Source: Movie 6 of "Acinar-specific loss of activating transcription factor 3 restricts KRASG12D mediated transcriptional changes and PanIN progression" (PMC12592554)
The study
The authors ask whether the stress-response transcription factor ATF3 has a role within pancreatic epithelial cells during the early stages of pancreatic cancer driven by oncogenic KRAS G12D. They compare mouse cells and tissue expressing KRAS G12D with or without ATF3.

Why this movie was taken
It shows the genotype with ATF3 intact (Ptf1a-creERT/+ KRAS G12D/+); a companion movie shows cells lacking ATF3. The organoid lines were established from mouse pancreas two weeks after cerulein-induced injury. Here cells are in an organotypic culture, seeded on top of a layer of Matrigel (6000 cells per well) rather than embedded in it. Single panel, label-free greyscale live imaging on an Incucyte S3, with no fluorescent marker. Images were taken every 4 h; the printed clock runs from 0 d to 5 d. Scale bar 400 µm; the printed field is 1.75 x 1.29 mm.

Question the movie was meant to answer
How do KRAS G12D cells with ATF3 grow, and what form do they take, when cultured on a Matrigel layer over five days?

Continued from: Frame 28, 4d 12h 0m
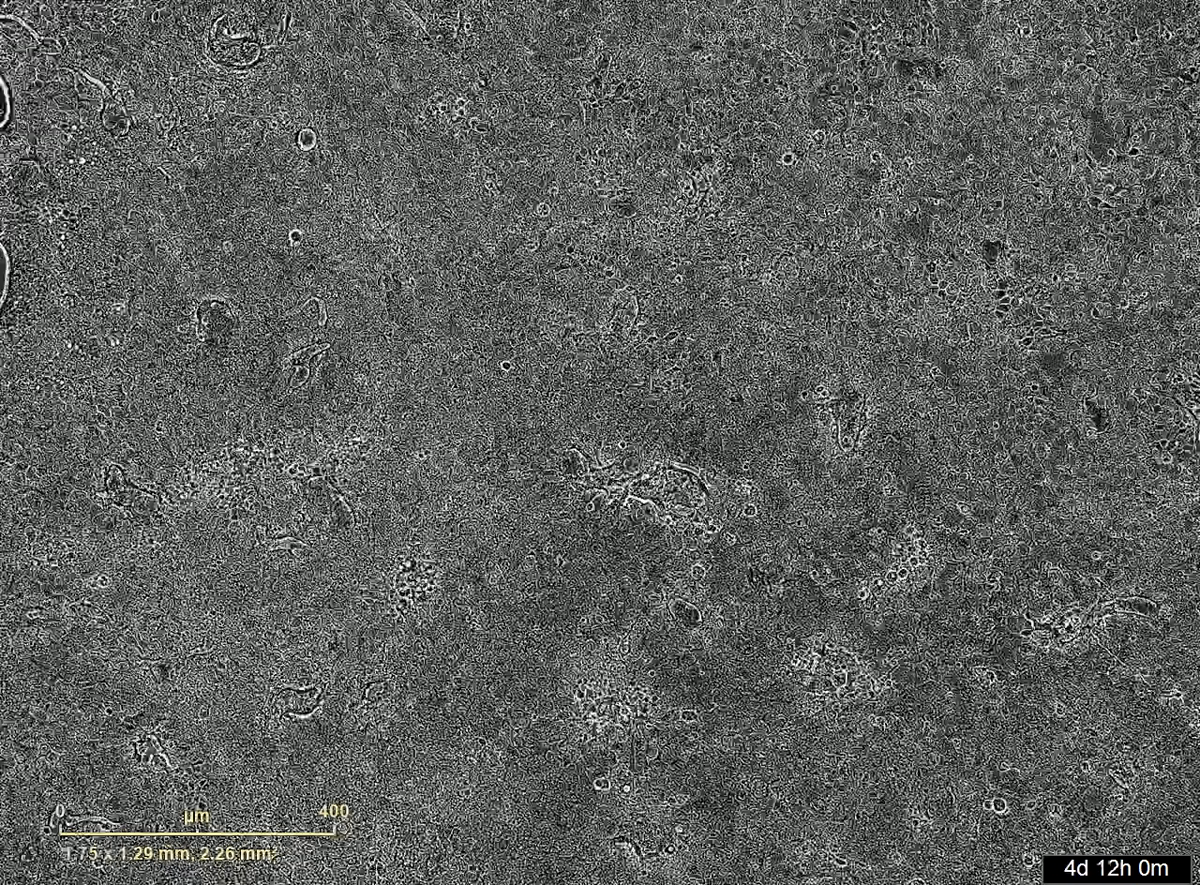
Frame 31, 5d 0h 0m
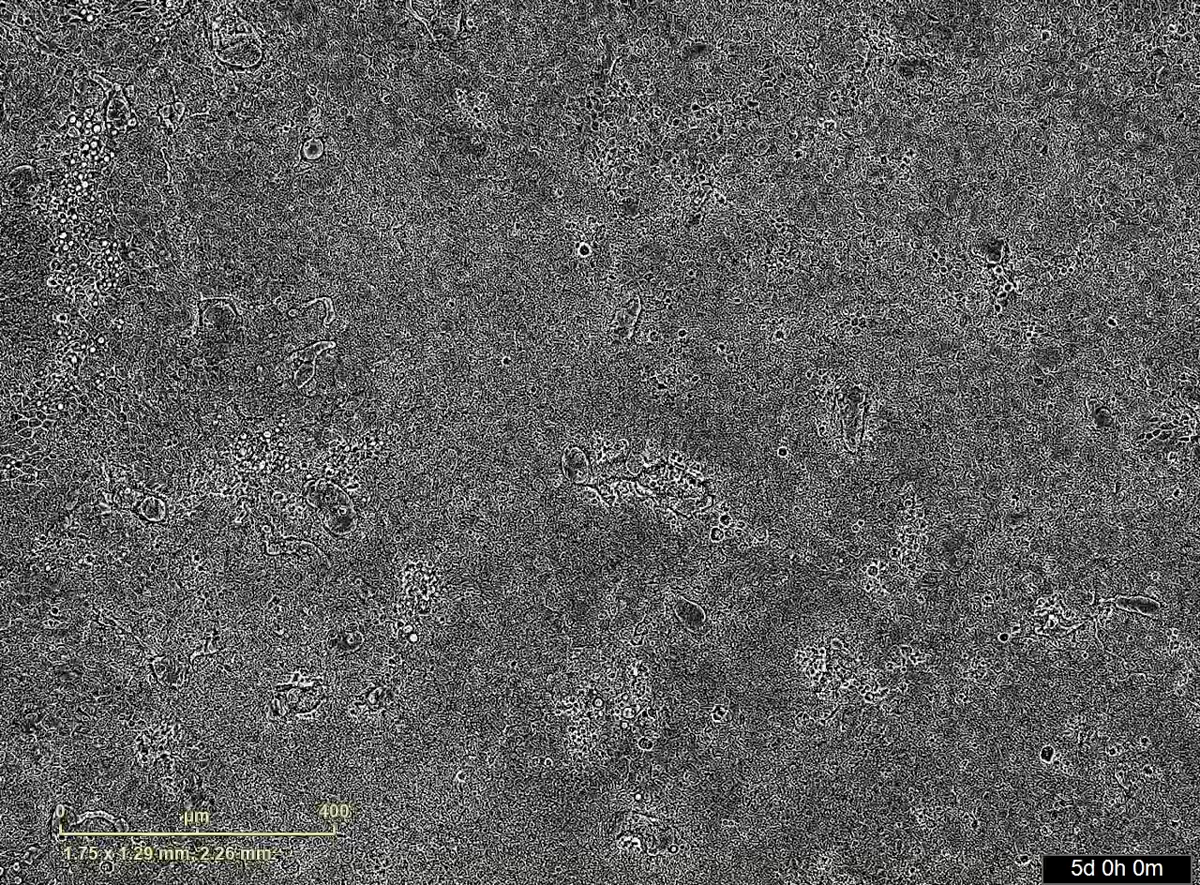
The epithelium has closed its last visible free edge and now remodels as a crowded sheet. The left arcs are gone by 4d 16h, and inside that former margin a few rounded, refractile bodies build into a band roughly 100 × 350 µm by 5d. Each is about 10–15 µm wide, so they may be cells extruded as crowding rises after contact, although dying cells or vacuoles would look similar. No hole opens beneath them, so the layer probably stays sealed.

The central raised focus persists but looks looser. To its left, a smooth-edged oval about 100 µm long and 50 µm wide becomes distinct by 4d 20h beside a patch of rounded bodies. Smaller ovals, roughly 40–60 µm, sharpen at the focus's left end, just below it and farther left. Such outlines suggest small cysts, domes or folds, but without depth a lumen is unproven. The enclosed upper-left spheroid also keeps its wrinkled oval outline to the end.

Over five days, these ATF3-intact KRAS G12D cells have mostly gone from clusters to one cohesive sheet with local three-dimensional foci. This genotype alone cannot show how much of that depends on ATF3.

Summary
Pancreatic epithelial cells carrying KRAS G12D, with ATF3 intact, built a continuous epithelium by clustering, spreading, fusing and probably dividing. At 0 d they were mostly single and rounded. By 16 h many had gathered into compact, motile clusters, with streaks suggesting that contraction was pulling on the Matrigel. By 1d 8h some clusters had flattened into concave-edged islands that were already taking in neighbours, probably as integrin adhesion and protrusion overcame cortical tension. Others spread later, so roundness was often a temporary state.

Islands linked into broad sheets by 2d 16h, covering about four-fifths of the field by 3d 4h and 97% by 3d 20h. Enclosed gaps closed quickly, consistent with crawling plus a contractile actomyosin edge. Cell–cell junctions probably kept the sheet cohesive, as no obvious single-cell dispersal appeared. The last visible free edge was gone by 4d 16h. Patches of rounded bodies were clear by 3d 16h, and raised or folded foci developed from about 4 d; both persisted to 5 d. Some foci arose where compact clusters had been enclosed, and crowding probably added to them.

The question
On a Matrigel layer, these cells grow vigorously and mainly take the form of a cohesive, spreading sheet. Compact clusters are established at 16 h, spreading islands at 1d 8h, joined sheets at 2d 16h, near-confluence at 3d 20h and a complete sheet with local foci at 5 d. The movie answers this clearly for form and expansion in this field, but only partly for growth: coverage combines division, flattening, fusion and arrival from outside the view. Label-free images also cannot establish lumens, polarity or invasion into the matrix.

The companion movie of cells lacking ATF3 looks very different. Those cells stay almost entirely as separate, enlarging spheroids until about 4 d, and at 5 d only a few have flattened into islands, with most of the field still open. Visible bodies at 0 d were, if anything, more numerous there (about 460 against 350), so sparser plating does not explain the lack of a sheet. The contrast fits a role for ATF3 in early spreading and motility, but one field per genotype cannot prove it; replicate lines and ATF3 re-expression are needed.

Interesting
Clusters with ATF3 moved about 5–6 µm per hour between frames, against about 1.5 in the companion over the same period from 16 h to 2 d. Motility may therefore drive the merging. Confidence is high for the difference in these fields and low for its cause. The radiating streaks raise the idea that clusters attract one another through the matrix, but no clear bias toward the nearest neighbour was found among clusters that could be followed. Clusters that fused were under-counted, so attraction remains open. Bead tracking, with and without myosin inhibition, could test it.

Enclosed gaps closed at about 13–15 µm per hour averaged round the edge, and up to 25 across the short axis, while open margins advanced at roughly 4–12. This may reflect a purse-string of actomyosin. Confidence is moderate for the difference, because the ranges nearly meet, and low to moderate for the cause. Live actin and myosin reporters, with laser cutting of the margin, could separate cable contraction from crawling.

Some late three-dimensional structures arise at earlier compact bodies. The cluster that joined the central strand at 2d 16h can be followed through a fold at 3d 8h and paired ridges to the central focus, and the upper-left spheroid remains as a wrinkled oval to 5 d. Clusters may leave lasting niches that become cysts or folds. Confidence is moderate for the shared site and low for a cyst. Mosaic labelling and confocal imaging of polarity, division and death markers could test this.

